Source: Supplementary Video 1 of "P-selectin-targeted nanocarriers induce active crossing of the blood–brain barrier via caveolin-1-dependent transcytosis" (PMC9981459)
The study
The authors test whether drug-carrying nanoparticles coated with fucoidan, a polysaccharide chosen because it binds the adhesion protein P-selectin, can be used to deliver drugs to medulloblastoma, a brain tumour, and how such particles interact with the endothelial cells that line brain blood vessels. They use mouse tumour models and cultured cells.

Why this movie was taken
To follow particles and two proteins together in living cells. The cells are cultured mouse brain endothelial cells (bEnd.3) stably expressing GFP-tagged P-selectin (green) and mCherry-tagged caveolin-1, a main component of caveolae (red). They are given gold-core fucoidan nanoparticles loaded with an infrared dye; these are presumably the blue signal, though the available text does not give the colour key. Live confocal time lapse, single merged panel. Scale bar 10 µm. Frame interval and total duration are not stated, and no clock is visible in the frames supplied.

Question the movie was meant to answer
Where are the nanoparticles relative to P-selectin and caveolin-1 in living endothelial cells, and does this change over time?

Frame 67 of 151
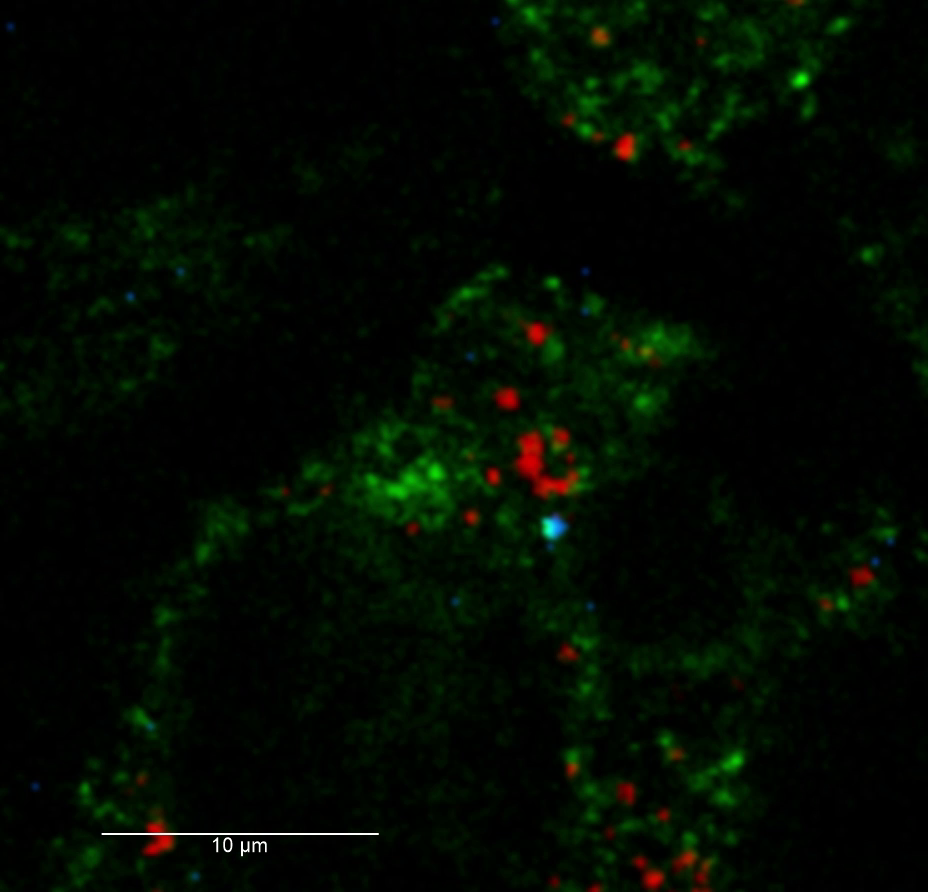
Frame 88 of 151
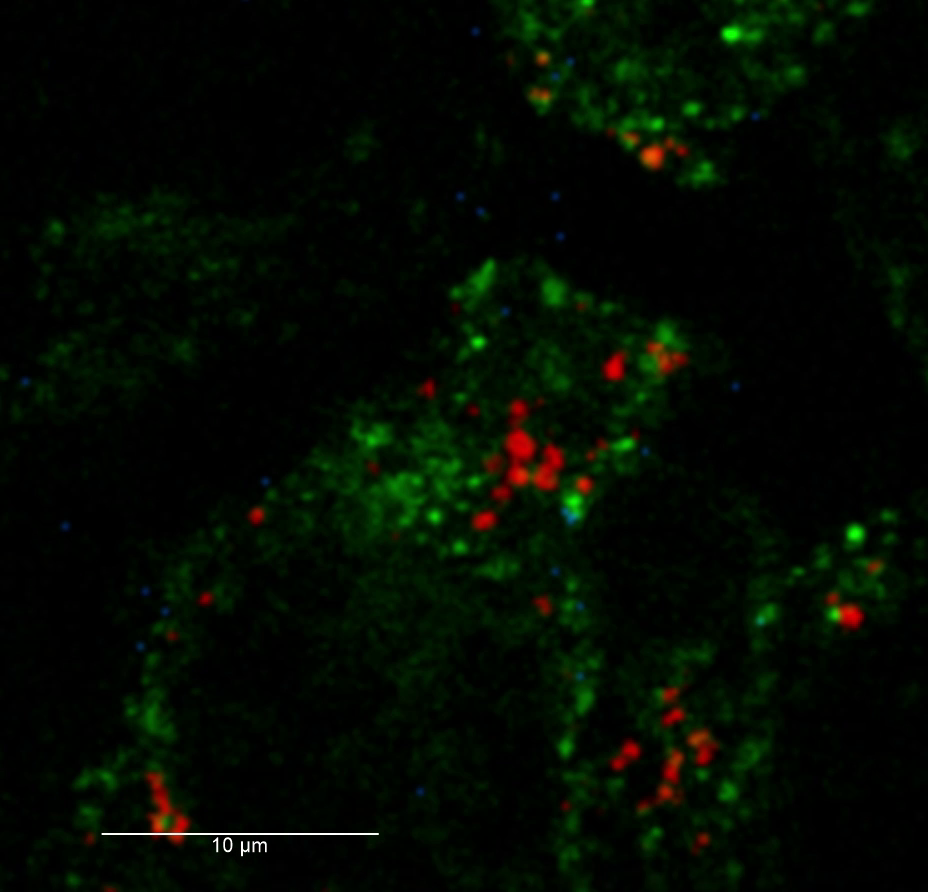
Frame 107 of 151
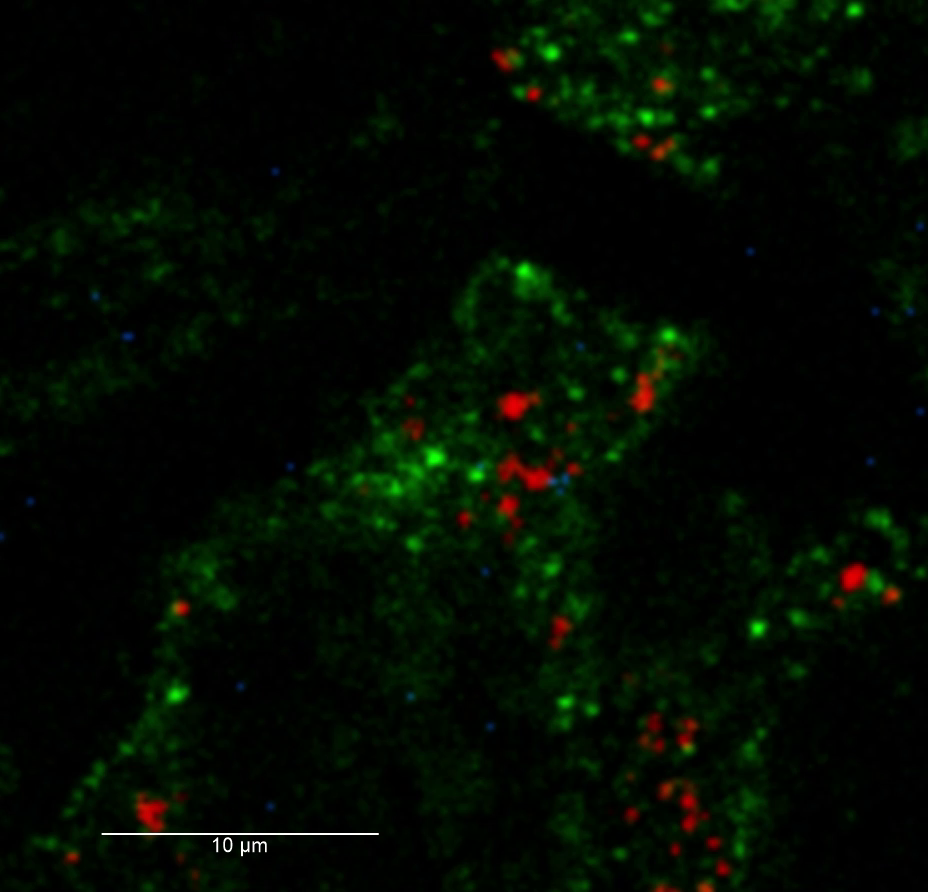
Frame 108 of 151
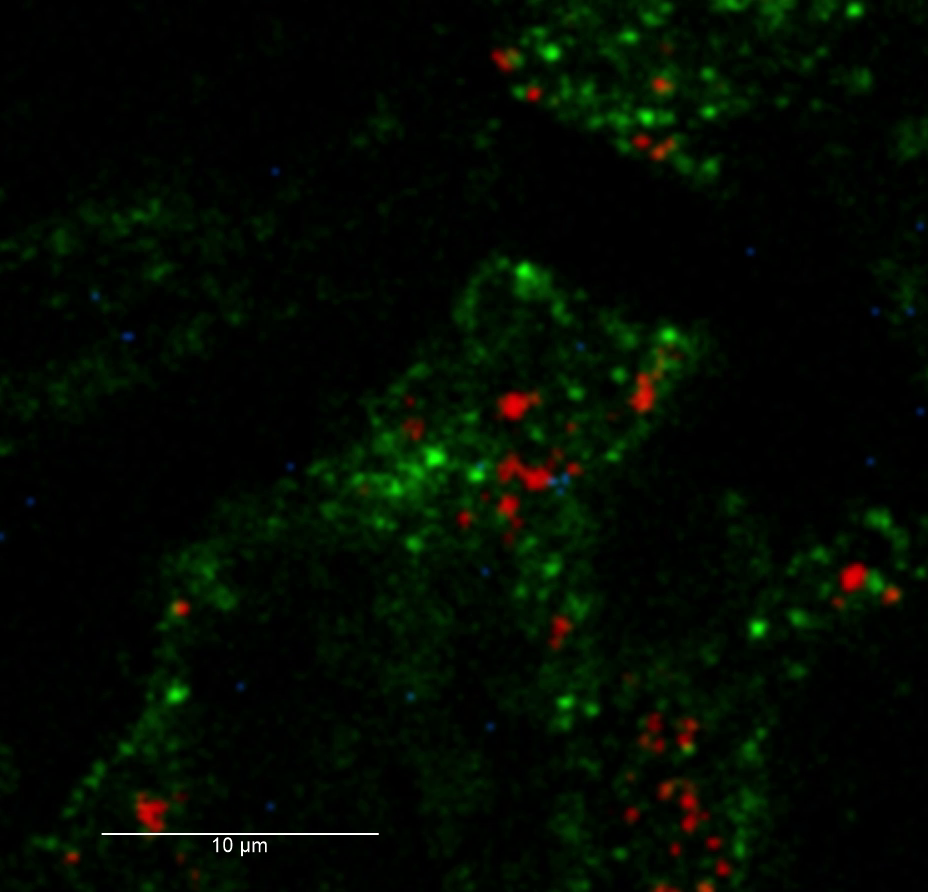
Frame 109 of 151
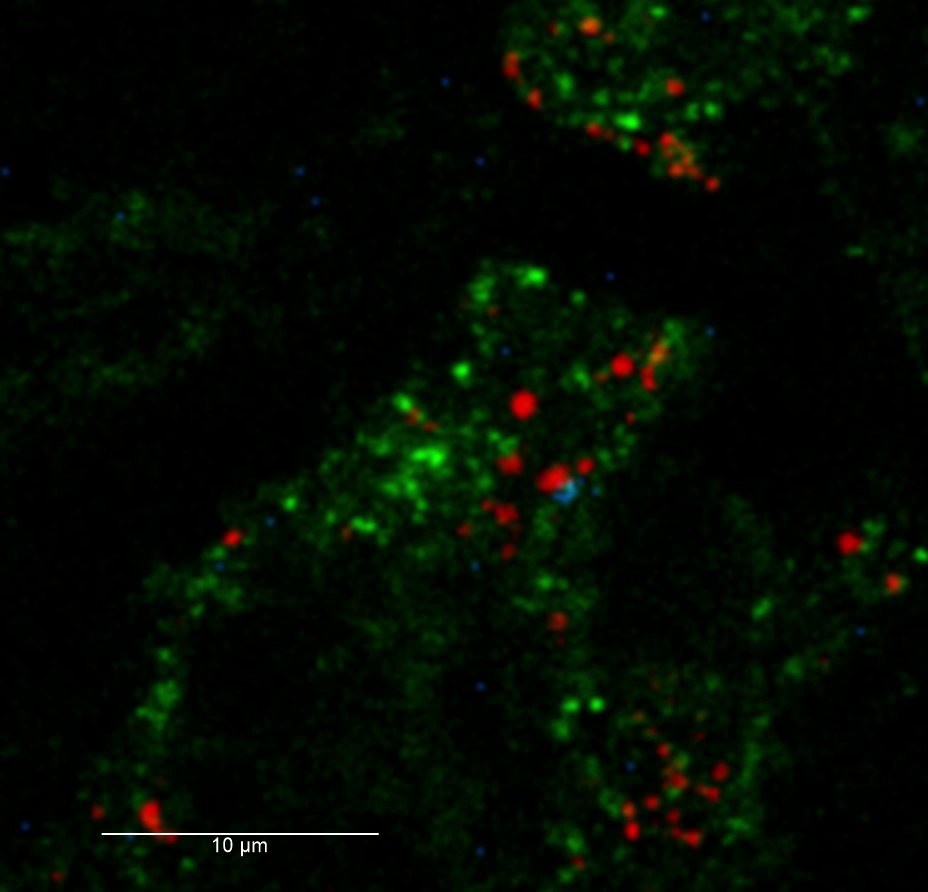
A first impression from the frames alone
The particle group overlaps P-selectin first, then caveolin-1, with P-selectin leaving as a bright neighbouring patch. Frames: P-selectin covers part of the particle group around frames 60-71. At 74 most of it forms a bright patch at the group's side, and at 78-85 that patch sits next to the group while caveolin-1 overlaps the particles. P-selectin touches again at 88-92, and at 99-102 the particles squarely overlap a caveolin-1 cluster with no strong P-selectin on them. Inference: receptor may gather on the particles and then be sorted away as they meet caveolin-1 membranes, an untidy handover rather than one stable three-part complex. The return of P-selectin at 88 counts against a strict one-way order. This is one group, in one optical plane, not tracked continuously.

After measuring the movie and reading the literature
Particle clump touches P-selectin, then caveolin, back and forth
In one brain endothelial cell a single clump of drug-carrier particles overlaps P-selectin for about four snapshots and caveolin-1 in separate snapshots, but it goes back and forth, its order is not clearly above chance, and the paper already shows these snapshots, apparently with two neighbouring pairs in the reverse of the movie's order.

What could not be tested comes first: there is one clump, in one cell, in one plane, with no second movie, z-stack, compartment marker or live-imaging control. Whether particles enter vesicles, or receptors are sorted, cannot be decided here.

What is seen agrees with the first reader. The clump carries raised P-selectin at time points 58, 63, 68 and 73, loses it at 78 and 83 while caveolin-1 rises, regains it at 88 with caveolin-1 low, and overlaps caveolin-1 squarely at 98; by 114-119 neither is raised. The blue palette contains green, but removing it leaves the P-selectin signal, and equally bright particles at 37 and 48 lack it. The 151 frames contain only 23 distinct images, so the story rests on about ten.

Does it beat chance? I moved the clump's path through the cell and measured again. Caveolin-1 contact survives correction for 23 looks (p=0.045) and passes at 83 and 98 in 9 of 9 settings. P-selectin contact does not survive (p=0.22) and depends on the blue subtraction, although its persistence at 58-73 is unusual in a window picked afterwards (p=0.014). The two proteins are significant together at 0 of 23 points, but that is expected 75% of the time. Caveolin-1 coming later has p=0.19 over the movie and 0.055-0.085 in the reader's window. So an order is neither shown nor excluded. A bright P-selectin spot stays within about 1.2 um through 93, but crowding prevents following it. I infer intermittent contact or overlap in projection as most likely.

The source paper already tells the broad story. Its text says P-selectin engagement is followed by uptake in caveolin-1 vesicles, and Supplementary Fig. 14 shows these very images. Matching 9 of 9 panels by eye, 2 of 8 steps run backwards relative to the movie: f is 88 and g is 83; h is 119 and i is 98. In movie order the caveolin-1 contact at 83 precedes P-selectin at 88. I cannot say whether figure or movie has the true order. Independent evidence for P-selectin and caveolin-1 in uptake, Supplementary Fig. 9 and Fig. 3, is untouched.

Nearest outside work opened is selectin clustering in caveolae (PMC7548125), clathrin-site P-selectin (PMC9156680) and particles on caveolin-1 vesicles (PMC9178038). What is left as new is small: a reversal in one clump, measured against chance, and a panel-order mismatch.

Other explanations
1. Authors' reading, about 22%: P-selectin engagement, then uptake in caveolin-1 vesicles. For: P-selectin plus caveolin-1 overexpression raises uptake and P-selectin antibody lowers it (Supplementary Fig. 9); knockout lowers uptake (Fig. 3); EM shows particles in vesicles; caveolin overlap here beats chance. Against in this movie: caveolin-1 at 83 precedes P-selectin at 88, and caveolin-1 overlap is not kept after 98; one plane cannot show entry.
2. First reader's handover with P-selectin sorted away as a patch, about 8%. For: a bright spot goes from 0.2 um (68) to 0.5 (73) to 1.1 (78), brightness at 73-88 of 206, 172, 204, 198; window order p=0.055-0.085. Against: back at 0.5 um at 88; spots cannot be followed (nearest bright spot at the next time point is typically 0.6 um away); no compartment marker.
3. Clump already in an endosome or lysosome that meets other bodies, about 10%. For: persistent from frame 1; the text reports particles in caveolae and lysosomes. Against: no marker.
Display bleed, cut to another cell and bleaching do not explain the ups and downs.

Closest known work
Nearest: PMC9981459 (source; opened), same clump and same broad order in Supplementary Fig. 14; left over are only the reversal, the measurement against chance and the panel-order mismatch.
PMC7548125 (opened): selectins cluster in caveolae, P/E-selectin with caveolin-1 Pearson about 0.6; no particles; predicts overlap rather than exclusion.
PMC9178038 (opened): live silica particles on mCherry-caveolin-1 cups and vesicles in lung epithelium; no receptor channel.
PMC9156680 (opened): P-selectin puncta at AP2/clathrin sites; no particles; no caveolin passage was returned by the search.
PMC5670330 (abstract opening only): caveolin-independent HDL transcytosis in brain endothelium.

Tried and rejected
Rejected: blue-to-green bleed as the cause. Came out against a handover: whole-movie order (p=0.19; rotation 0.22), exclusion (75% by chance; r about -0.2, p about 0.15), corrected P-selectin contact (p=0.22), longest P-selectin run anywhere (p=0.10), top-three caveolin (p=0.09), mean P-selectin and caveolin over the movie (p=0.25, 0.08), run of near P-selectin spots (10 points, p=0.087). Came out against my own chance reading: corrected caveolin-1 (p=0.045), post hoc P-selectin persistence (p=0.014), window order (p=0.055-0.085). P-selectin significance depends on how much blue is subtracted. Positive control: the measure finds the visible caveolin overlap at 98 in 9 of 9 settings. No second clump was found: other blue objects reach at most about 5k summed, group 10-74k. A check returned nothing and was rerun as 22. Fig. 14 panels matched by eye only.

